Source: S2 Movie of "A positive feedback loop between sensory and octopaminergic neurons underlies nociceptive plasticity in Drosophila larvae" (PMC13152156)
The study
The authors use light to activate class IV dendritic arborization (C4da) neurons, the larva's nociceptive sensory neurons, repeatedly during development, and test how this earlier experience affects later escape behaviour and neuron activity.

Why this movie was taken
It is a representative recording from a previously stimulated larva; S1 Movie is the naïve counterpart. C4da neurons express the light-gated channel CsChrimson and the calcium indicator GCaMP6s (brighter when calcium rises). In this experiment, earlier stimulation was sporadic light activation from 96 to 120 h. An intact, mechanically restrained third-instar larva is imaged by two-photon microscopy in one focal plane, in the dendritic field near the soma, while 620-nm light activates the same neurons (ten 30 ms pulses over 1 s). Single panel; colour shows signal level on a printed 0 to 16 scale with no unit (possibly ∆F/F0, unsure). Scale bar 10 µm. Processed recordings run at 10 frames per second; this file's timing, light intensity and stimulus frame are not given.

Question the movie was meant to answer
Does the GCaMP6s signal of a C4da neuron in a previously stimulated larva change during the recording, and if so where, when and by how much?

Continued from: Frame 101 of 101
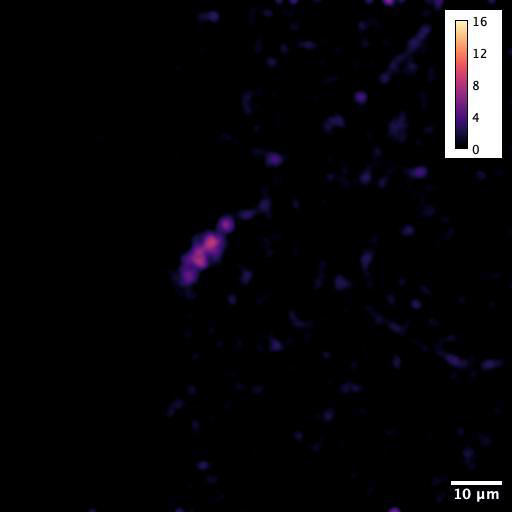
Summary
C4da neurons are larval nociceptors. Here CsChrimson replaces the noxious stimulus: light depolarises the neuron, calcium enters, probably largely through voltage-gated channels, and GCaMP6s reports it. Until frame 25 the cell rested, with the soma at about 4 to 8 on the scale and dendrites at about 1 to 3. The "LED ON" label spans exactly frames 26 to 30, and calcium rose in soma and dendrites together at frame 28. It kept climbing just past the end of the label, peaked at about frame 32 with spots of 12 to 15 in the soma and mostly 10 to 12 in major dendrites, then declined gradually. By frame 45 roughly half the rise was lost, by frame 56 about two thirds and by frame 69 about three quarters or more. About a tenth remained near frame 82; at the end the soma was at rest and the dendrites kept about 7%. The decay time constant was about 18 frames in the dendrites and 23 in the soma. If the label marks the 1 s train, frames are 0.2 s apart and these are about 3.7 and 4.5 s; at 0.1 s they are half that. Reported GCaMP6-type unbinding rates of 1 to 5 per second (PMC5138832, at 20 °C) suggest that unbinding alone is too fast, so slow extrusion or lingering activity probably contributes.

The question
Yes. This previously stimulated neuron shows one light-linked calcium transient in the soma and all major dendrites in view. Frames 1 to 25 give the baseline, 28 to 32 the rise, about 32 to 35 a rounded peak, and 36 to 82 most of the decline, followed by a small tail. Soma peaks roughly double (its average rises about 2.6-fold) and dendritic peaks rise several-fold. The movie answers when and where clearly, but how much only partly: the scale has no unit, one focal plane and movement distort single branches, and frame timing is uncertain. The single naïve recording (S1 Movie) has the label on the same frames and also rises at frame 28. Its signal was lower on the printed scale and fell more slowly, with about half the rise left at frame 56 against about 30% here. One larva of each kind, in different focal planes, cannot show that earlier activation caused this; that needs many naïve and stimulated larvae.

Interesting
1. The dendrites gain proportionally more than the soma, and a stretch 45 to 50 µm from the soma reaches 9 or 10 by frame 29, outshining the dendrite nearer the branch point. This suggests local calcium entry along the arbor. It resembles heat responses of C4da neurons, where proximal and distal dendrites rise together and need an L-type calcium channel, although there the soma rises more slowly than the dendrites (PMC4786431). I am fairly confident of local entry, less of the ratio. Faster volumetric imaging with a calcium-insensitive reference fluorophore, with and without L-type channel knockdown, would test both.

2. Calcium keeps rising for a frame or two after the label disappears and then falls slowly. This could reflect continued firing, release from internal stores, or merely slow clearance and indicator kinetics; store release played a negligible part in the heat-evoked transient (PMC4786431). The persistence is clear; its cause is not. Electrical recording during the same light train, and knockdown of ryanodine receptors or the plasma-membrane pump, would separate these. The dendrite just beyond the soma's opposite end lost its signal fastest, a time constant near 13 frames, but focus may account for that.

3. A thin process leaving the soma opposite the first branch point reaches only about 2 to 5 near the peak. It is first detected at frame 29, a frame after the other branches, and is largely lost by frame 50. It could be the axon or a fine dendrite, responding weakly or lying partly out of focus, and its dimness may explain the apparent delay. Confidence is low; an axonal marker and a z-stack would identify it.

